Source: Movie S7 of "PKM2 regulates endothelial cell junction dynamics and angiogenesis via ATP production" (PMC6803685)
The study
The authors silence PKM2 with siRNA, or inhibit it with the drug shikonin, in cultured human umbilical vein endothelial cells (HUVECs) and in mouse retina, and examine cell-cell junctions, migration and vessel sprouting.

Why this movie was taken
It is one of a set of live recordings of junctions with and without PKM2 inhibition, before and after the growth factor VEGF. Here HUVECs are treated with shikonin, with no VEGF added; companion movies show vehicle-treated cells and cells given VEGF. The cells carry a lentivirus coding for VE-cadherin-EGFP (green), which labels the adhesion protein VE-cadherin at endothelial cell-cell junctions. Single panel, one channel, live confocal imaging at 37 °C. One image per minute, 15 frames; the printed clock runs from 00:00 to 00:14 and is read as hh:mm. Scale bar 10 µm. The shikonin dose for this movie is not stated.

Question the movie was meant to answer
How do VE-cadherin-labelled junctions between neighbouring cells look and behave over about 15 minutes when PKM2 activity is inhibited, without VEGF?

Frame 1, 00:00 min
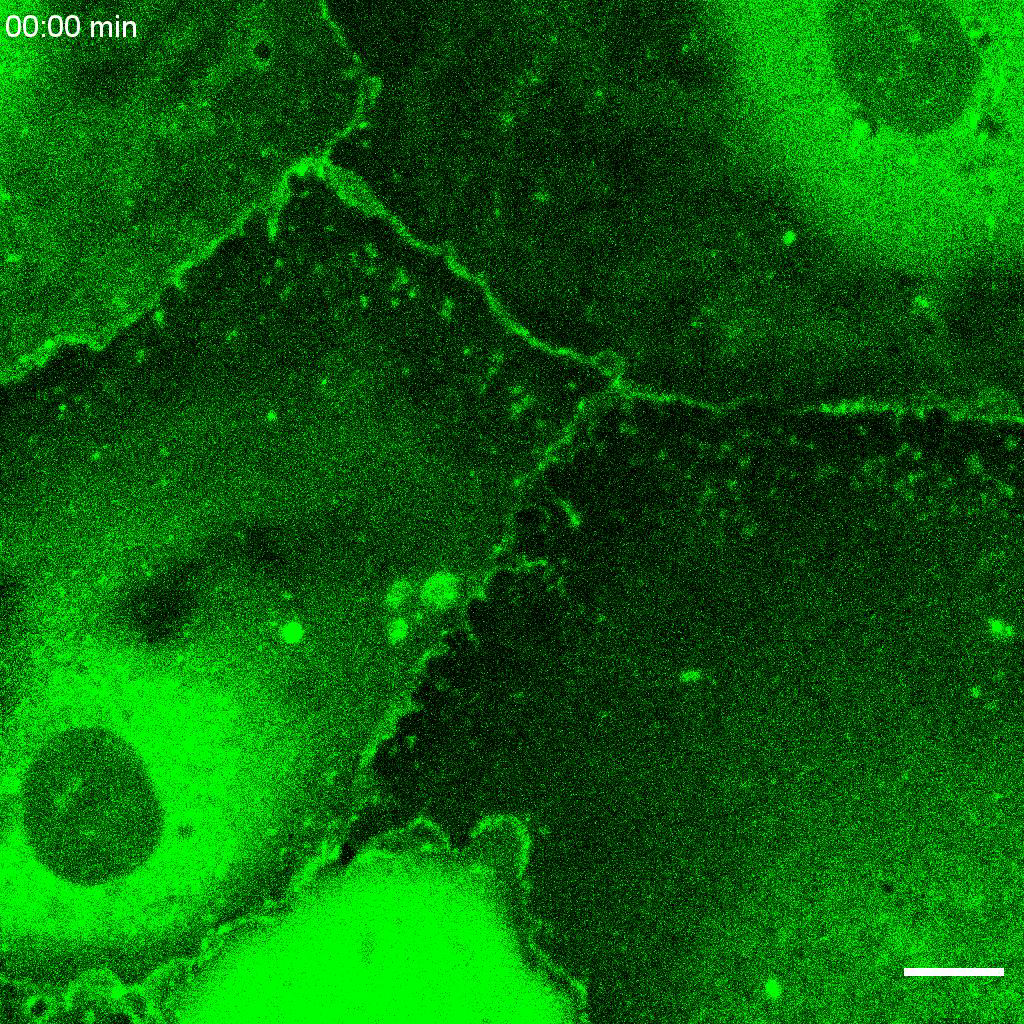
These endothelial cells form a monolayer held together by VE-cadherin, whose extracellular domains bind between neighbours while its tail links through catenins to actin. In other studies, junctions are continually rebuilt: small actin-driven protrusions push across the contact, new VE-cadherin adhesions form, and old ones are endocytosed or pulled apart by actomyosin. This work consumes ATP, much of it glycolytic in endothelium. PKM2 catalyses the final ATP-yielding step of glycolysis, so shikonin tests whether junctions stay organised without its activity, here in the absence of VEGF.

At the start the cells still adhere, but their contacts differ. The upper borders carry narrow, nearly continuous VE-cadherin, widening into a small plaque near one three-cell corner, probably where membranes overlap. The border between the two large lower cells is fainter, serrated and interrupted, with short spurs, and the very bright cell below meets its neighbours along scalloped loops, which suggests ruffling or uneven tension. A small dark space at that cell's corner may be a gap. VE-cadherin-EGFP also fills the perinuclear cytoplasm, probably newly made protein in the ER and Golgi, and marks puncta that could be endocytic or secretory vesicles. One frame cannot show turnover or attribute the irregularity to shikonin.

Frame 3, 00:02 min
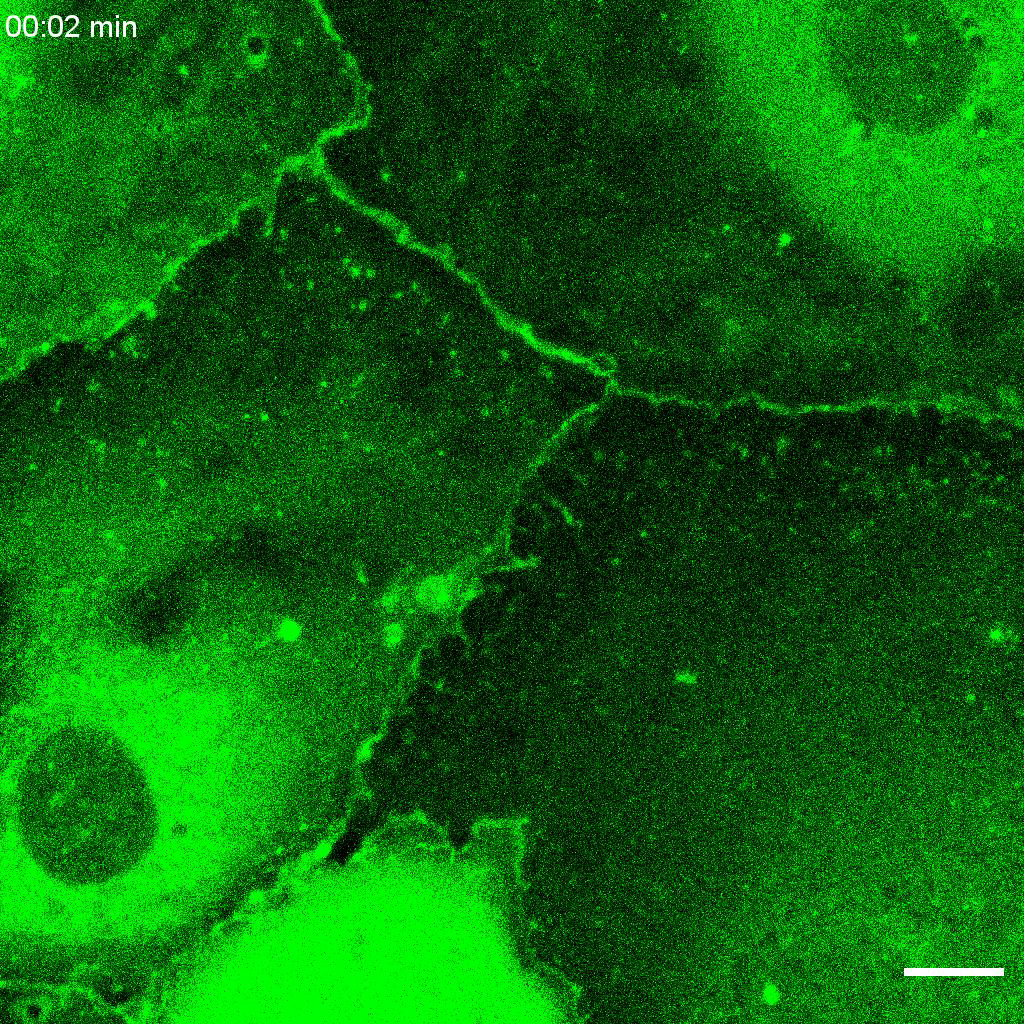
The cells are still remodelling their junctions within two minutes, so PKM2 inhibition has not frozen VE-cadherin adhesion. Near the upper three-cell corner, the plaque stretches along the upper middle border at 00:01, then narrows by about a third by 00:02. This fits an overlap between neighbours retracting and its VE-cadherin being gathered into a linear junction, as reported when junction-associated lamellipodia retract in other HUVEC cultures (PMC5738342), though a slight focus change could contribute. The right-hand border also fills an apparent break.

Adhesion gives way at the corner of the very bright cell. The dark space there opens within the first minute into a slit about 2.5 µm long and then holds that size. Its signal now falls well below the cytoplasm of both neighbours, which strengthens the reading of a small gap. The same cell's rounded loop becomes a straighter edge with a sharp corner, probably because actomyosin is pulling on remaining attachments. Spurs persist along the serrated border. Many small puncta change position or disappear, consistent with vesicle traffic, but their direction cannot be resolved at one-minute intervals.

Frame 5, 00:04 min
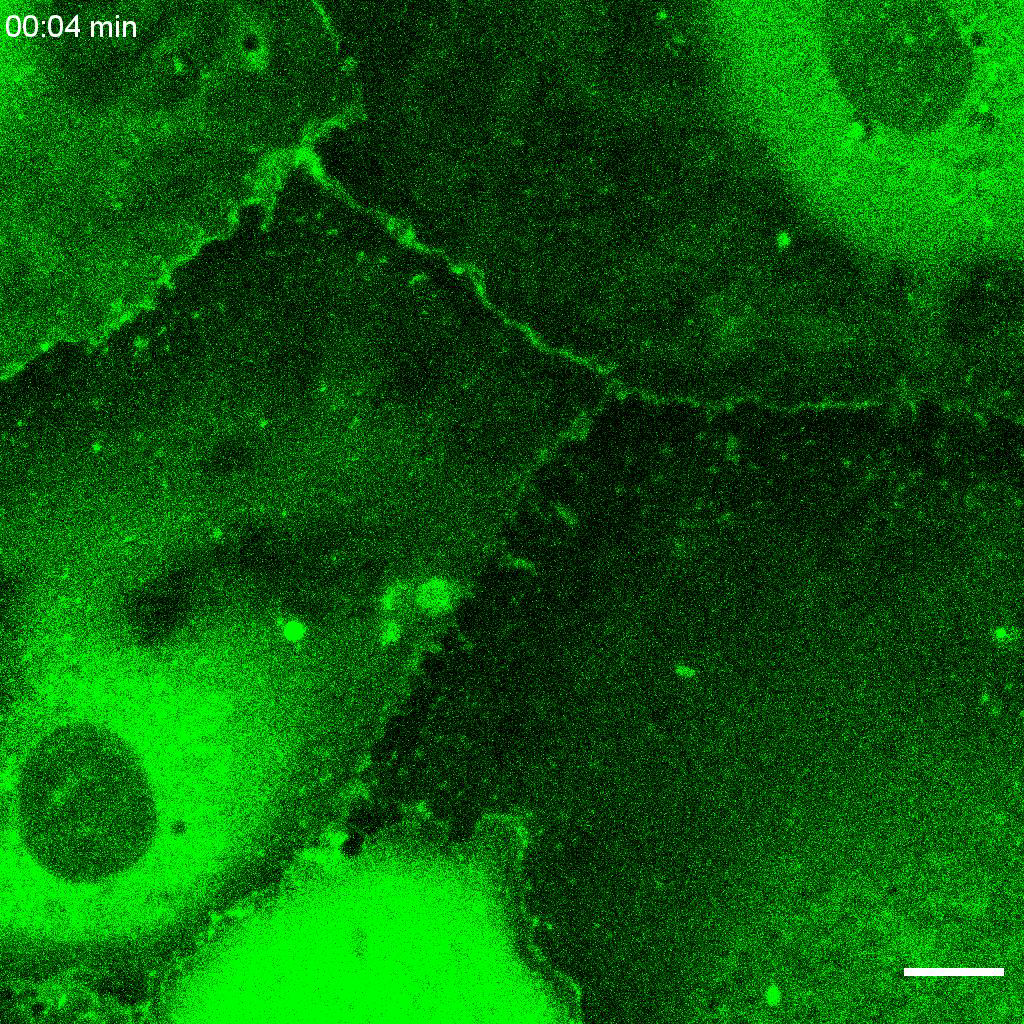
The cells keep reshaping their contacts, most clearly at the upper left three-cell corner. There, VE-cadherin on the left border gains about half its signal between 00:03 and 00:04 and spreads into a mesh-like patch 3 to 4 µm wide, while the other borders dim. That local gain suggests renewed membrane overlap with fresh VE-cadherin clustering, probably driven by small actin protrusions. The first plaque lay mainly on the upper middle border, so the contacts meeting at this corner seem to broaden in turn. The upper border loses continuity near the same corner by 00:04.

Elsewhere the serrated border is still traceable at 00:03 but breaks into faint fragments by 00:04, though several spurs remain. At the central three-cell corner, the small VE-cadherin ring present at the start has opened into a ragged strand. Cadherin could be dispersing or being internalised, but cytoplasmic puncta fade over the same interval, so a focus shift probably explains part of the loss.

The slit beside the very bright cell shrinks. VE-cadherin-rich membrane gathers at its lower end at 00:03, and by 00:04 only a small dark spot remains, little darker than the thinnest cell edges, beside a ragged dark patch. The gap may be partly resealing.

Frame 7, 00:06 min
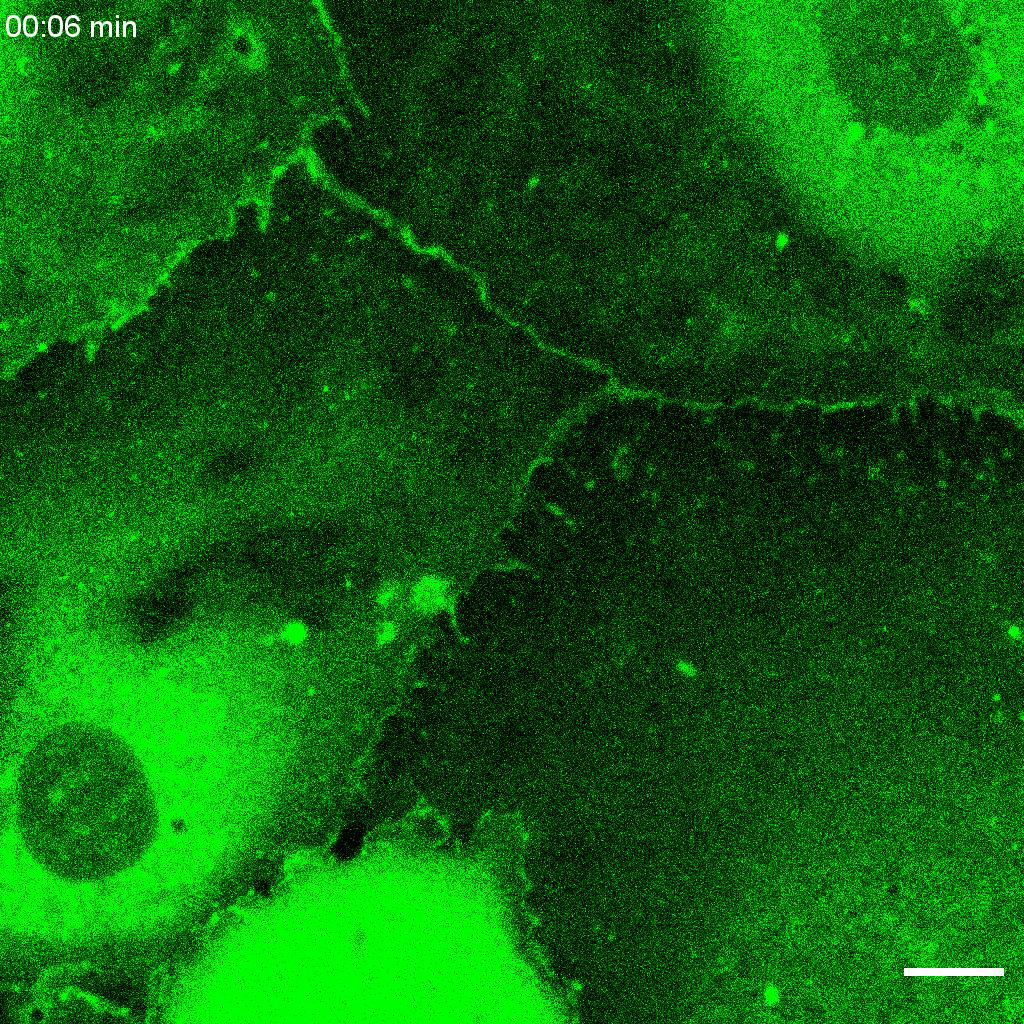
The cells draw in the broad patch at the upper left corner. VE-cadherin's mesh is still about 4 µm wide but dimmer at 00:05, and by 00:06 it has narrowed, leaving two short prongs on the left border. This second broad-to-narrow change supports the cycling idea: overlapping membrane probably retracts, leaving prongs where adhesions still hold. The upper border briefly regains a continuous line at 00:05, then by 00:06 ends short of the corner, with a hook facing it across a small break, so that reconnection lasts about a minute.

The serrated border recovers its upper part as a continuous band at 00:05, then narrows into scalloped arcs between spurs. Such a quick return favours a focus shift over real cadherin loss at 00:04. Inward-curving arcs suggest actomyosin tension on separate anchor points, and a similar comb of short spurs becomes clearer at the far end of the right-hand border.

The gap beside the very bright cell enlarges again to more than 3 µm long, and a second small dark spot appears along the same contact, so any resealing was brief. Attribution to shikonin still needs the vehicle movie.

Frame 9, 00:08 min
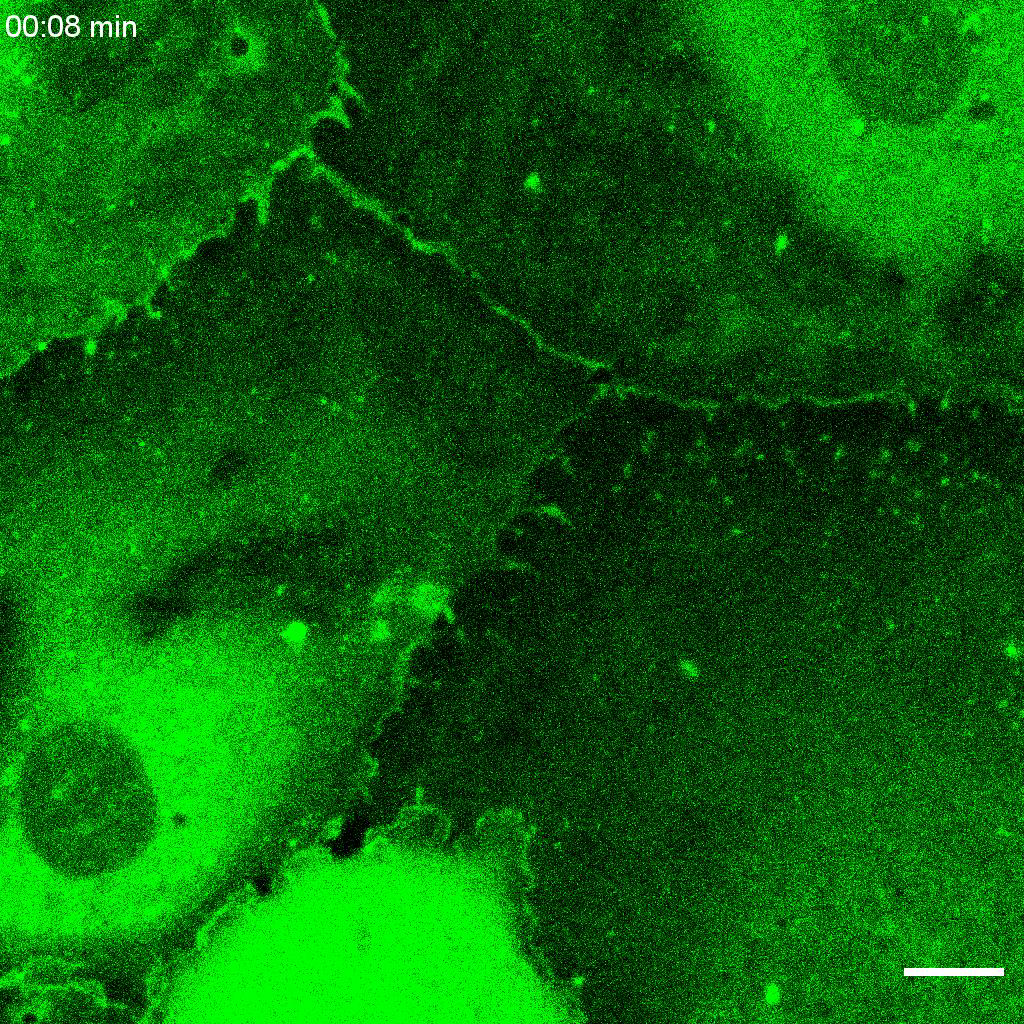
The cells are reconnecting some contacts while loosening others. At the upper left corner, the hook and the end of the upper border meet by 00:08 in a spurred VE-cadherin bridge. A protrusion probably carried membrane across and let new adhesions form, but small dark pores within the bridge suggest that the contact is incomplete.

At the central three-cell corner, the junctions no longer meet cleanly: a faint dark spot appears at 00:07 and is about 1.5 µm long by 00:08. Tension from three borders probably converges there, so adhesion may be slipping, though the spot is still too small to establish a gap. The upper serrated border fades into separate curved spurs with dark bays between them, while its lower half gains a clearer scalloped edge from 00:07. These opposite changes make a uniform focus shift insufficient, though local tilt remains possible.

Along the far right border, the spurs shorten into dots, and puncta stand out in the cell below. They could be internalised VE-cadherin or small membrane contacts. The gap beside the very bright cell is at its largest so far, about 5 µm² and 4 µm long, with a more ragged outline.

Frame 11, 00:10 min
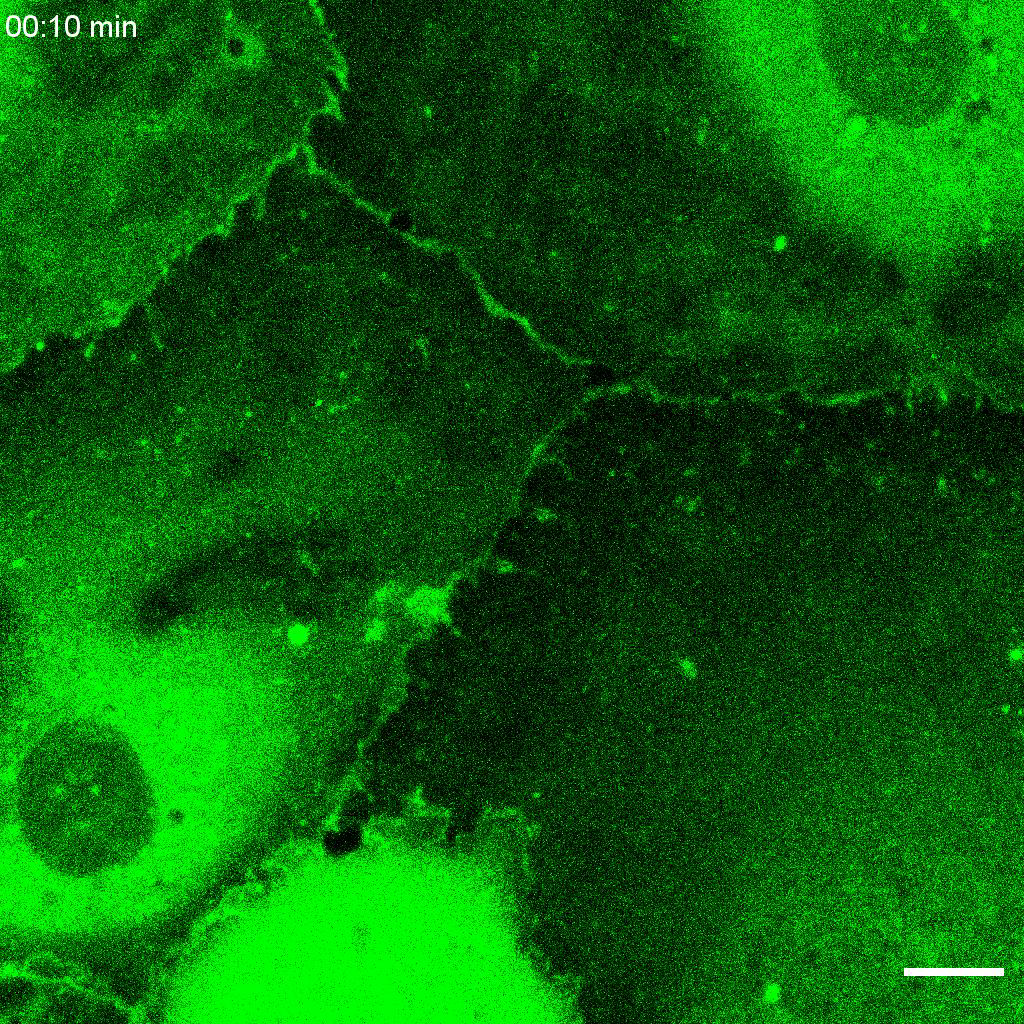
The two large lower cells rebuild a continuous contact. VE-cadherin returns along the upper serrated border at 00:09, and by 00:10 it forms a thin line from the central three-cell corner to the mid-border plaque. Spurs persist on the right-hand cell's side, perhaps as tethers left where membrane retracted. The lower half also straightens, suggesting tension along a connected junction. The loosening at 00:08 was therefore brief or partly a focus effect.

Openings form or persist where borders meet or bend. The central-corner spot grows to about 3 µm² by 00:10, strengthening the case for a small gap. A second round opening appears within the upper middle border and reaches nearly 2 µm. In the new bridge near the upper left corner, a pore becomes distinct at 00:09, and at 00:10 dark space still separates the two overlapping ends. The main opening by the very bright cell shrinks by about half at 00:09 and becomes rounder, with a second dark pocket above it by 00:10, while the smaller spot along that contact disappears under patchy VE-cadherin, consistent with closure. Even with PKM2 inhibited, these cells can reconnect junctions within minutes, but repair is uneven.

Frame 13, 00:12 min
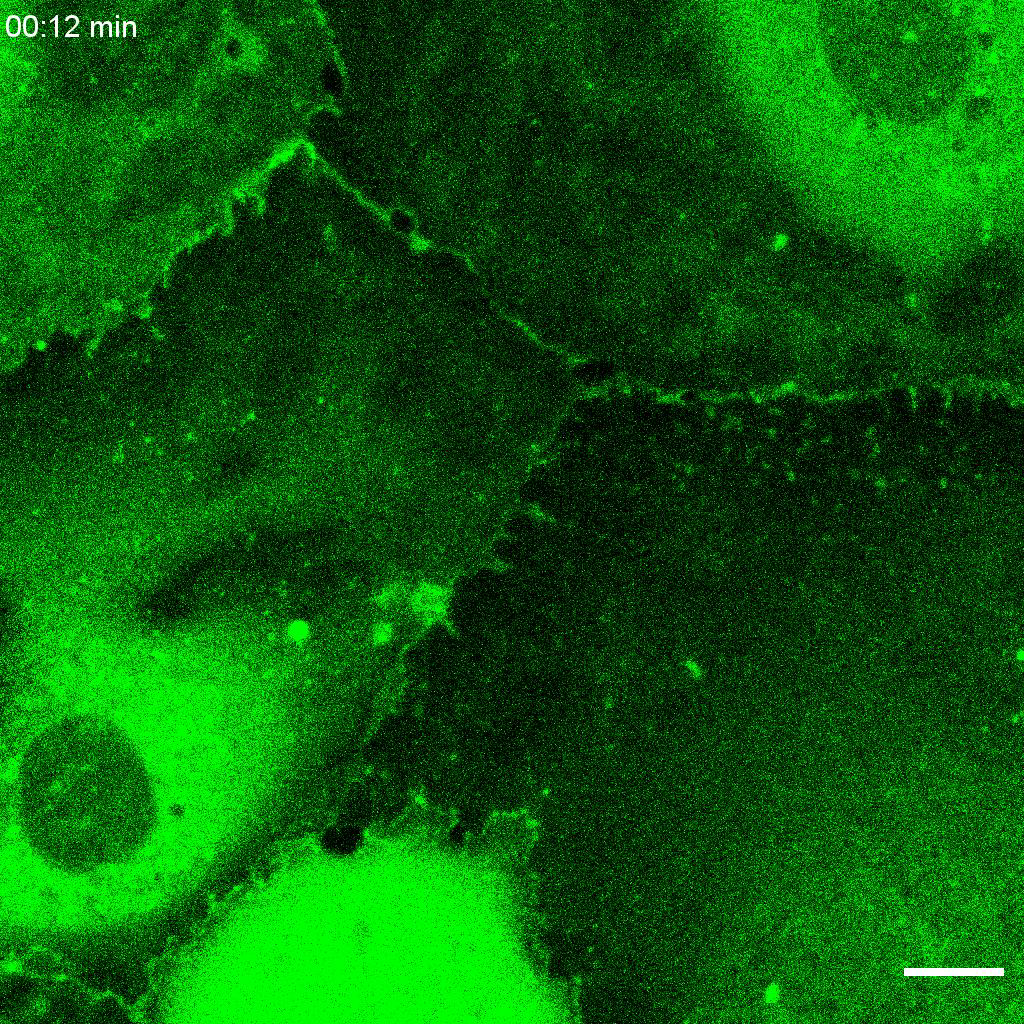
The cells are widening some discontinuities again while strengthening adhesion nearby. At the upper left corner, VE-cadherin thickens along the left border and its spurs from 00:11, probably as renewed overlap. The upper border meeting that corner instead thins: the pore in its bridge widens to about 2 µm at 00:11 and 2.5 µm at 00:12, with only a faint strand left along one side. Corner tension may be shifting onto the reinforced contact.

VE-cadherin now rims the hole in the upper middle border, and the hole narrows by 00:12, suggesting that the junction has split around a small opening and is closing on it. The central-corner gap narrows slightly at 00:11, then lengthens into a slit about 3.5 µm long. The serrated border brightens below its plaque at 00:11, but by 00:12 both halves fade, leaving spurs above. Real dispersal and a local focus change both remain possible.

The main opening beside the very bright cell persists, while the smaller one along that contact stays covered, with only slight shading at its site. With PKM2 inhibited, the cells still remodel adhesion, but several repairs do not last.

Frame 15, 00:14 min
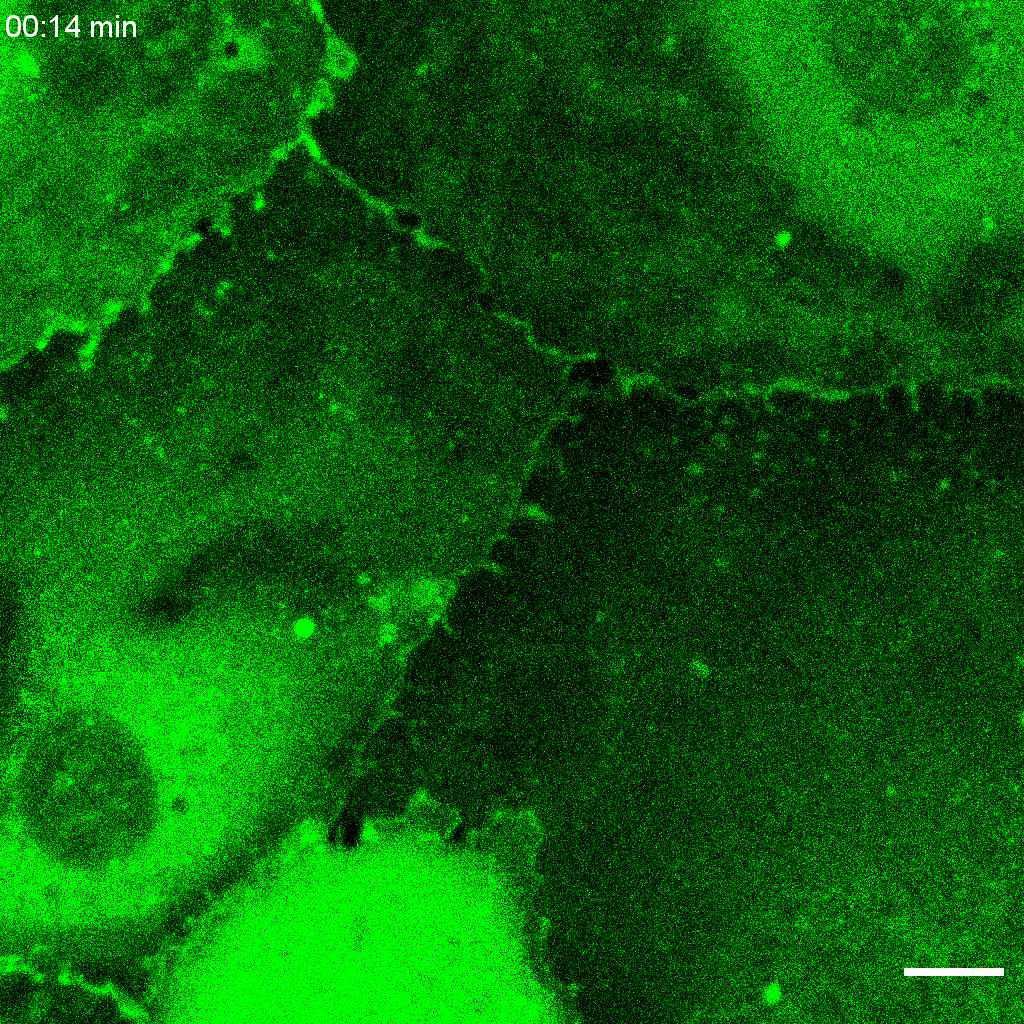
The cells reseal one opening while another widens. Beside the upper left corner, the hole in the upper border shrinks to a rimmed pore at 00:13, and by 00:14 it is gone, with a broad VE-cadherin plaque about 3 µm across and a second patch flanking the site. Membrane has probably spread across and formed new adhesions, much as junction-associated lamellipodia close gaps in other HUVEC cultures (PMC7815704). The neighbouring left border thins near the corner, so the reinforcement there was temporary.

The serrated contact again forms a thin line from 00:13, and by 00:14 its lower end reaches the main opening beside the very bright cell. From 00:13 a thin strand divides that opening, which falls to less than half its 00:12 area, suggesting partial bridging. At the central corner, the slit becomes a broader gap of about 4 by 2 µm, separating the right-hand border from the other two, perhaps under converging tension. The hole in the upper middle border remains, and smaller pores now show along the right-hand and left borders. Both nuclear outlines blur at 00:14, so a focus change may contribute to these differences.

Over 14 minutes, shikonin-treated cells keep remodelling adhesion, with gaps recurring at corners and along borders. Whether PKM2 inhibition alters that balance needs comparison with vehicle-treated cells.

